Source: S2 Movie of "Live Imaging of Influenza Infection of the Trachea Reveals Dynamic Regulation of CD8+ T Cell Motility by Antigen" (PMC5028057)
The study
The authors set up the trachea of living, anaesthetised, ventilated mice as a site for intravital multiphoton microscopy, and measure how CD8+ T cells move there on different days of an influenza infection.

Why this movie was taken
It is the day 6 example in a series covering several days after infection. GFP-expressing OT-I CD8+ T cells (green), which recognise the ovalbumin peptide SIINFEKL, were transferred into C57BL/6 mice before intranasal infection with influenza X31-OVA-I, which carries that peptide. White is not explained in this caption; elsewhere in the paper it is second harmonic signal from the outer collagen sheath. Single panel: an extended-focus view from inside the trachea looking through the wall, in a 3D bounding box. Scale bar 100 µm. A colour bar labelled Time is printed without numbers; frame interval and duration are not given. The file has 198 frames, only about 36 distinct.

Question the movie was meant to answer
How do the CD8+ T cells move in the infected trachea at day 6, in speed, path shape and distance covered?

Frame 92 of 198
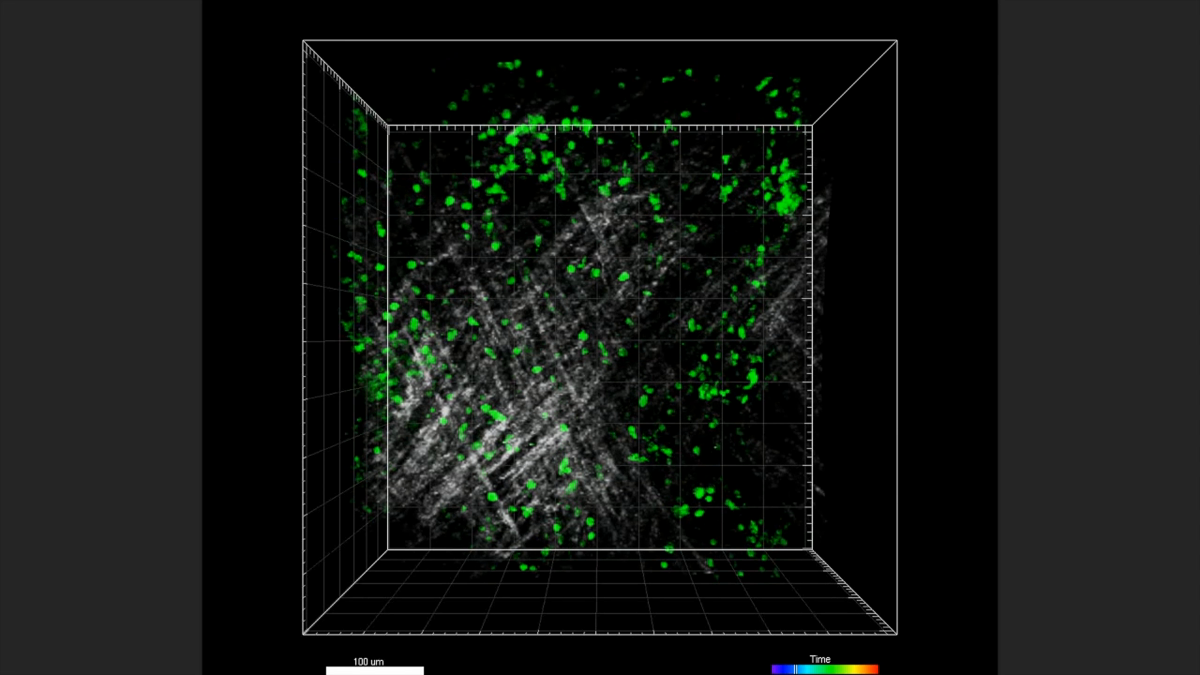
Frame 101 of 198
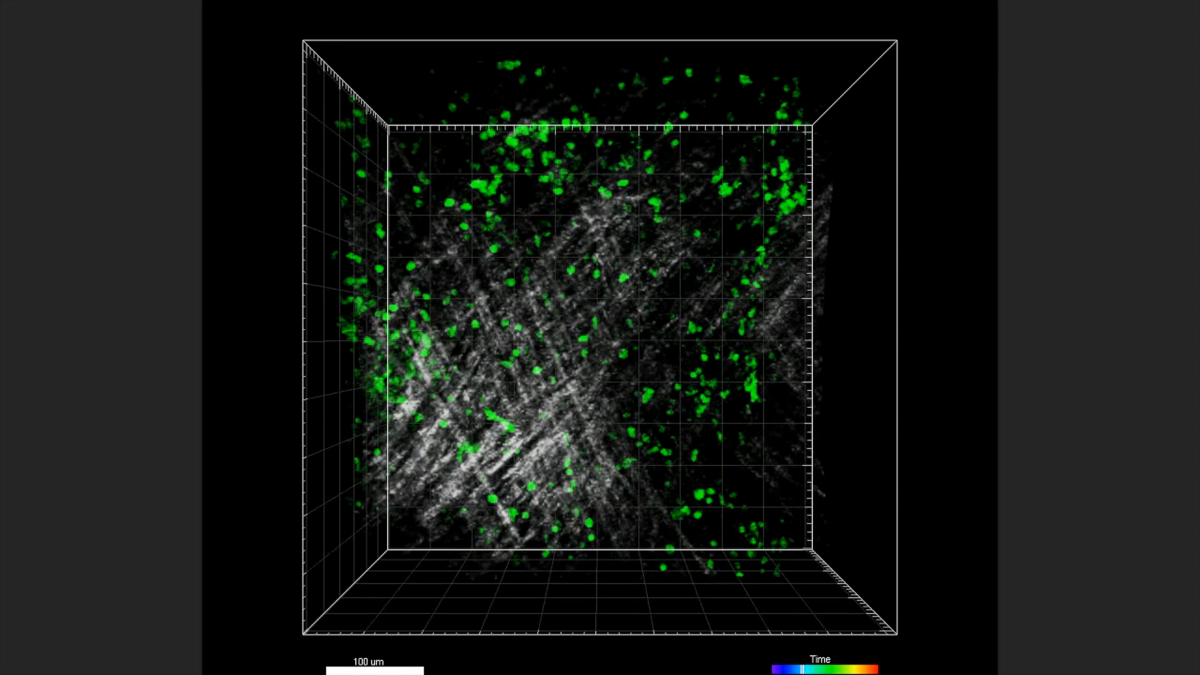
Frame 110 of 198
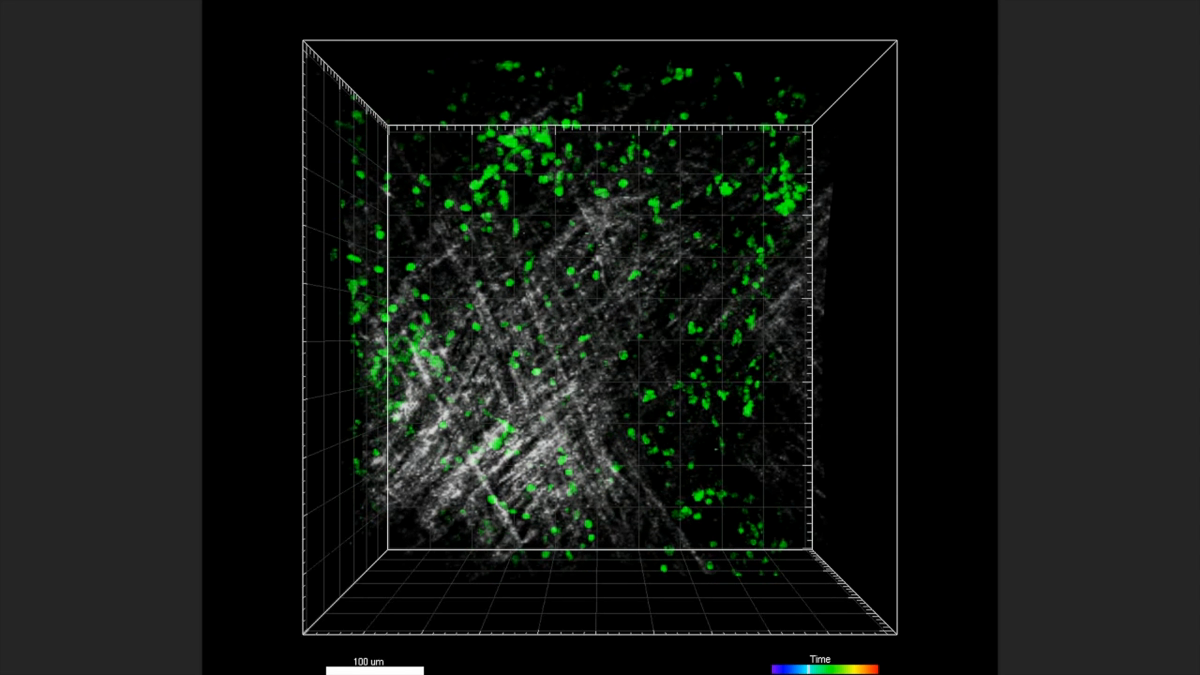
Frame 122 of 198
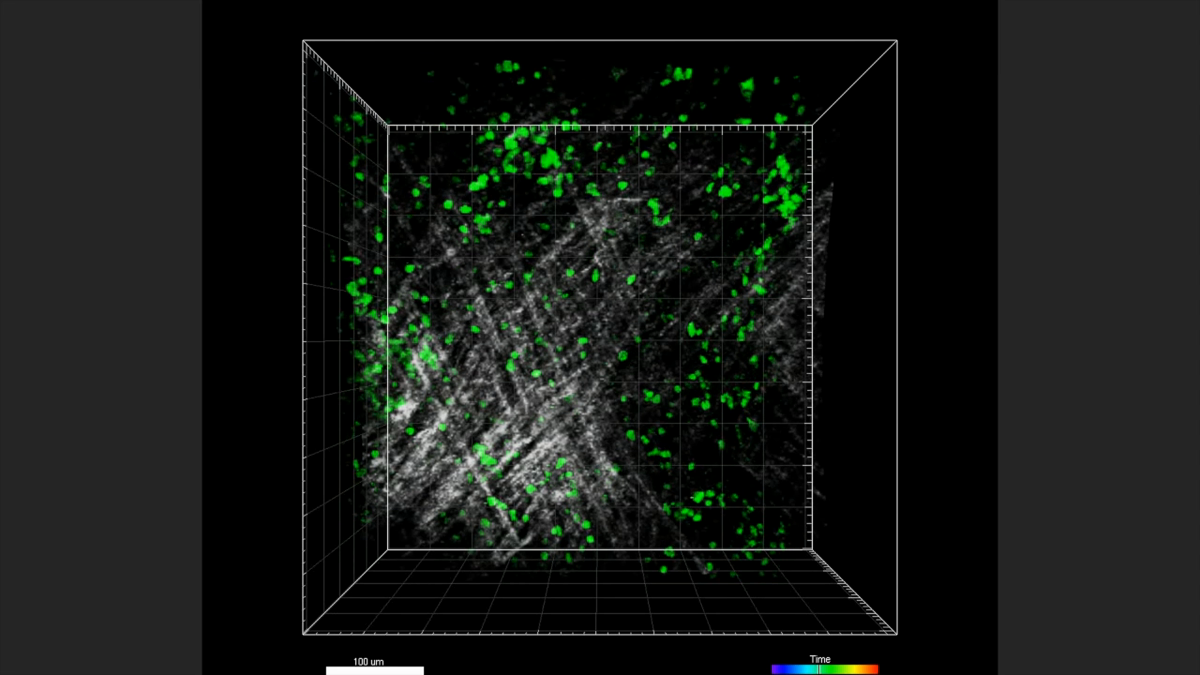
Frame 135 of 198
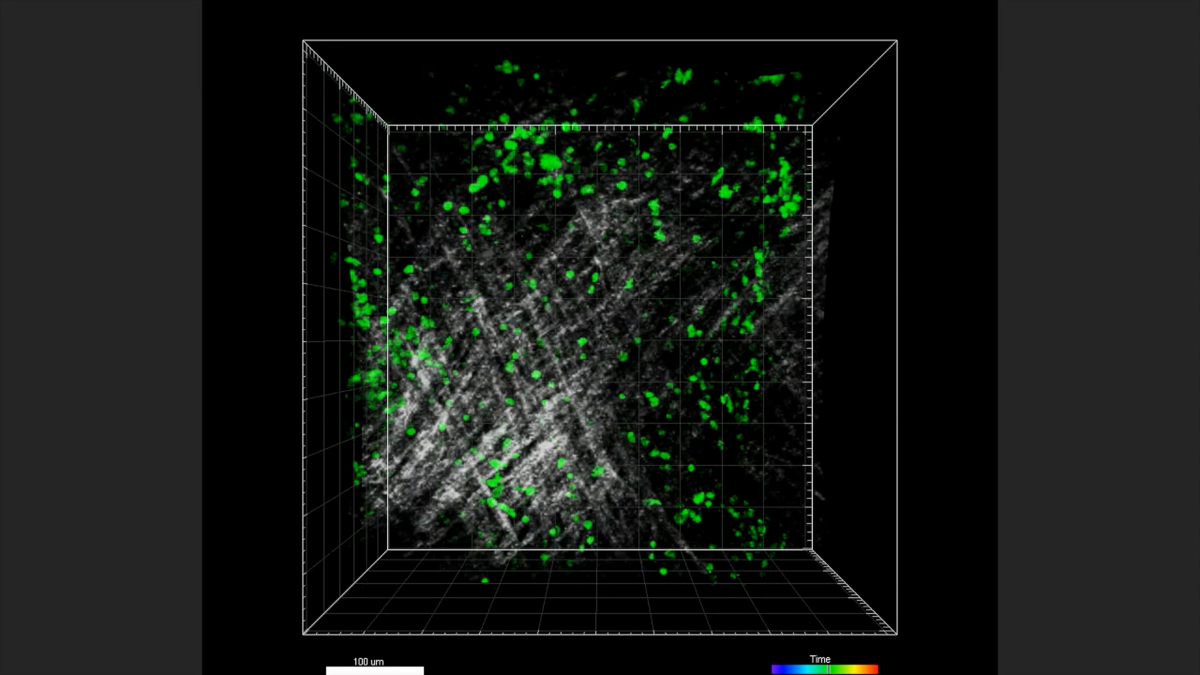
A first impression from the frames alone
One patch of wall repeatedly gathers and releases T cells, like small pulsed swarms. Seen: T cell bodies form compact masses at nearly the same patch at about frames 84-88, 115, 140-145, 157-168 and 187. In between they string out or break up, and a few round holders stay put. Most single cells over the upper collagen show no such cycle. Inference: the site, rather than a stable cluster of cells, is what persists. It could be an infected focus, a chemokine source, an antigen-presenting cell or a point of vessel exit. The repeated return suggests waves of recruitment or serial short contacts with one target. Established: T cells can be drawn to sites of antigen recognition by local chemokine. Infected cells, vessels and chemokine are unlabelled here. Depth is compressed, so cells passing through the volume at different depths could mimic gathering.

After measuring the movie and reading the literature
T cells crowd one patch once, not repeatedly
In one movie of a day 6 flu-infected mouse windpipe, T cells crowded a small patch of wall during one continuous spell rather than in repeated pulses, as a band of moving cells passed in from the neighbouring wall and partly drew back; whether the same cells stayed together is untested.

Two things first. Whether the same T cells stay together could not be tested, because cells merge inside the mass and the original stacks are not available. And this is one patch in one recording.

The first reader saw T cells gather and disperse five times at one patch and proposed a persistent attracting site. The crowding is real. Green area in a 30 px disc stays near 130-220 px for the first third of the movie, climbs to 742 and falls to about 300; at most 1 of 270 density-matched discs varied as much. But it is one spell. Only 2 of the 5 claimed episodes are clearly high at the patch, and both fall in one unbroken high run, t14-t24. The first two are below the in-between average, with the mobile signal up to about 50 px higher up the wall. The number of peaks is no more than equally smooth random series give. In the reader's favour, the run has two sub-peaks, and the claimed frames average 446 px against 371.

What links the masses is movement. With drift corrected, one V-shaped band runs about 85 px (near 85 µm) down the wall by t17 and back about 66 px by t31. The patch above empties as this one fills. Following the band collects 215 px of mobile signal, against 118 at the best fixed site; none of 500 shuffled versions reached it. S8 shows the same recording from the side. The main mass fits one slab about 15 µm thick at the four time points printed for t16-t22, so depth overlap does not explain it; the earlier masses are ambiguous.

Several measurements count against a cohesive group. Mobile signal in the corridor falls from 635 to 415 px and then doubles, so cells enter and leave. Of 210 comparable corridors, 29% have paths as strong and 4% gain as much from moving. A whole-field search did not pick the band out, and later tracks are poorly aligned. A larger hump occurs elsewhere in this movie and at day 7. Independent cells sharing a route are nearly as likely as a group; effector T cells in inflamed lung follow vessels.

The source paper reports day 6 motility cell by cell; Fig 6A was read by caption only. Published cytotoxic T cell swarms converge on a target.

Verdict: a real, single crowding, best read as cells passing through. Pulsing is not supported. Infected cells, chemokine and vessels are unlabelled, so cause is untested.

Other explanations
1. Independent fast cells sharing one route at overlapping times: 35%, nearly level with the group reading. For: 29% of matched corridors have paths as strong; corridor area doubles between t13 and t23; day 6 cells are fast and often directional. Against: one continuous band with a single reversal. Vessels are unlabelled in this movie, and the vessel movie S1 (day 7) was not opened.

2. A local attractor (infected focus, antigen-presenting cell, chemokine source) drawing one wave at t14-t24: 12%. For: a 4-5-fold rise, added mobile area in the corridor, and round holders nearby. Against: the mass had been moving before it arrived, and it leaves. Not testable: none of these is labelled.

3. Repeated pulses at one site, as first read: 5%. For: two sub-peaks within the high run, and a higher mean at the claimed frames. Against: only 2 of 5 claimed episodes are clearly high at the patch, and they form one run; the early masses are elsewhere.

4. Depth overlap: under 5% for the main mass, where one depth fits at the 4 time points printed for t16-t22. Not excluded for the earlier masses.

5. Drift, splice or display artefact: under 3%. Drift was corrected and repeated frames collapsed.

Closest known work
PMC7669268 (opened in passages) is the nearest: OT-I and other cytotoxic T cells swarm toward cognate tumour masses through CCL3/CCL4. Same: cytotoxic T cells gather locally. Differs: a defined target at which cells accumulate. Left as new, if real: in infected airway, a band that arrives and partly returns with no known target.

PMC5647329 (opened in passages): effector CD8 T cells in inflamed lung alternate confined and straight movement, guided by vessels. Same: directional travel that could supply a shared route. Differs: single-cell analysis in an LPS model. If the shared-route rival is right, little is left as new beyond this.

PMC3063765 and PMC8442869 (abstracts only): CD8 T cells at Listeria foci; memory CD8 T cells arrested in splenic monocyte clusters. PMC3606384 (abstract opening only): phases of CD8 T cell behaviour in influenza lung.

PMC5028057 (source, opened): per-cell motility only.

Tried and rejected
Tracking cells inside the mass: cells merge, and usable tracks are mostly stationary holders. Checking the S2/S8 time match by any green along the epipolar line: insensitive, about 0.97 at every offset; time bars and lagged overlap were used instead. Depth against patch area without a mobile mask: confounded by a constant row of cells. Whole-field straight-band search: target not above shuffled maxima, counted as evidence against. Frame shuffling destroys all continuity, so it shows that the band is continuous, not that it is a cohesive group. My first draft said no matched disc varied as much; the output supports only at most 1 of 270.

